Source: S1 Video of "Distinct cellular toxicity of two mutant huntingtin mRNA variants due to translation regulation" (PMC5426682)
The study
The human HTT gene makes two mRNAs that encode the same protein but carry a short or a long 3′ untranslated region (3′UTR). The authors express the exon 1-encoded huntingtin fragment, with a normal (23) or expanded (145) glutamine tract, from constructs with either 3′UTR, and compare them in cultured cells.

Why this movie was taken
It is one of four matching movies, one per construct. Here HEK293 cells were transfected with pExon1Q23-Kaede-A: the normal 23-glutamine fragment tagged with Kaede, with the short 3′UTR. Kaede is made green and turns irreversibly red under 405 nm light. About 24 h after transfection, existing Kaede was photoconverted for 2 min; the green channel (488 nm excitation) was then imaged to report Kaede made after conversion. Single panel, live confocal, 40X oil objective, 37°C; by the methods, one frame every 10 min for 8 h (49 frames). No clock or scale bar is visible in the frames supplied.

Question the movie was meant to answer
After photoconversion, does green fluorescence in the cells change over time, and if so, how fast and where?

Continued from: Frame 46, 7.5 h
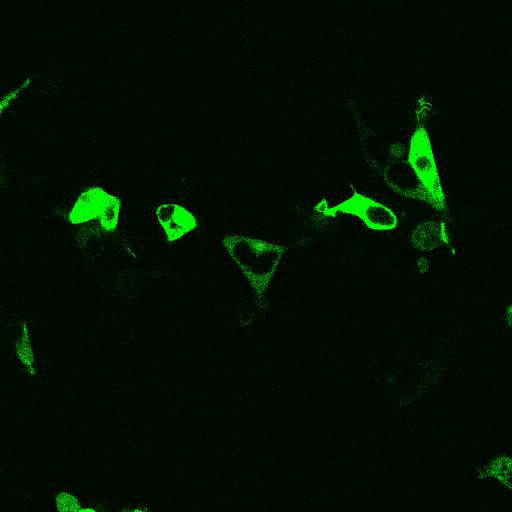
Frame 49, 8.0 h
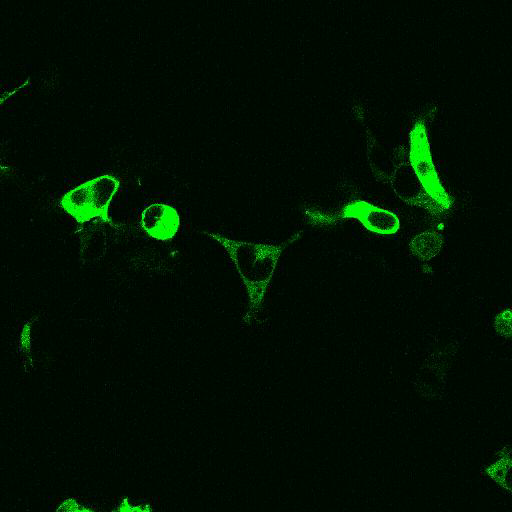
The HEK293 cells end the recording still changing shape, with no gain over this last half-hour separable from it. The middle cell regrows both upper arms at similar brightness and keeps its diffuse patch beside the nucleus. The neighbour rounds into a near-circle with its dark nuclear area pushed to one side, probably through lost adhesion. Mitotic rounding is less likely, since the fusion stays excluded there. Its lower spots vanish, supporting vacuoles.

The spindle cell reopens two dark spaces by 7.7 h, and both enlarge. That weakens my transient-vacuole reading: two nuclei or lobes are possible again. The tailed cell's frills shrink to a faint tuft, while the compact cell's arm blurs, probably leaving focus.

Over 8 h, green rose throughout the cytoplasm and then slowed. The middle cell, never saturated, reached half its final brightness at about 2.8 h and 90% at about 6 h. Signal summed over the main cells was about 60% of its final level at 3 h and 80% at 4.7 h, though clipping hides part of the late gain. This fits renewed synthesis from the short-3′UTR mRNA, increasingly offset by degradation and bleaching. Any 3′UTR effect needs the matching long-3′UTR movie. No convincing inclusions formed.

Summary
The HEK293 cells refill their cytoplasm with green Exon1Q23-Kaede after photoconversion. Existing Kaede was turned red, so new green mainly reports recent translation from the short-3′UTR mRNA plus chromophore maturation, minus degradation and bleaching. Residual green and chains already made but immature at the pulse could contribute early.

Green was near background at 0 h and rose in every 10-minute frame of the first 3 h. Between 1.3 and 2.3 h it about doubled in the left pair, the middle cell and both bright right-hand cells. Growth then slowed. Signal summed over the main cells was about 60% of its final level at 3 h and 80% at 4.7 h, a minimum estimate of the late gain because bright cells clip. The unsaturated middle cell went from 47 to 83 units above background between 3 and 8 h, changing little after about 6 h.

Throughout, the cells extended and withdrew protrusions and made and broke contacts. The fusion stayed mostly cytoplasmic, without convincing inclusions; the matching 145-glutamine, short-3′UTR movie does show compact, saturated, persistent bodies.

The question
Yes, green fluorescence increases. Location is clear: signal fills the cytoplasm and processes, while nuclei seen clearly in section hold only about 5–10% of the cytoplasmic signal. Timing is best read in the middle cell: half its final brightness at about 2.8 h, 90% at about 6 h, then near-flat. The bright cells share the early rise, but clipping and changing shape hide their later course. The slowing could mean synthesis approaching balance with degradation, bleaching by repeated imaging, or a focal change; one cell cannot decide.

Continued synthesis is the best explanation, but without a translation-blocked control it is inferred. Green also rises in the long-3′UTR movie, so recovery itself is not specific to this construct. Comparing rates needs each cell's converted red signal, which these movies do not show.

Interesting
1. Nuclei stay dark as cytoplasmic fusion accumulates. Tetramer size, export through huntingtin's first 17 residues (a CRM1-dependent signal in other work, PMC11753208), or both could explain this. Exclusion is well supported; its cause is not. Test a monomeric tag, mutations in those residues and Kaede alone, with a nuclear marker.

2. Neighbouring cells end at very different levels: the tailed cell is near saturation while the cell beside it stays dim. Plasmid dose is likely, but translation, turnover or focal depth could differ. Compare green gain with converted red Kaede per cell in z-stacks, and measure mRNA by single-molecule FISH.

3. A broad patch beside the middle cell's nucleus, roughly twice as bright as its typical cytoplasm, persists from 5.3 to 8.0 h and notches the nuclear area. Thick cytoplasm or a perinuclear compartment is likelier than an inclusion, since it stays diffuse and the rest of the cell does not dim. Its persistence is clear, its identity is not. Image centrosome and Golgi markers, and test its mobility by photobleaching.

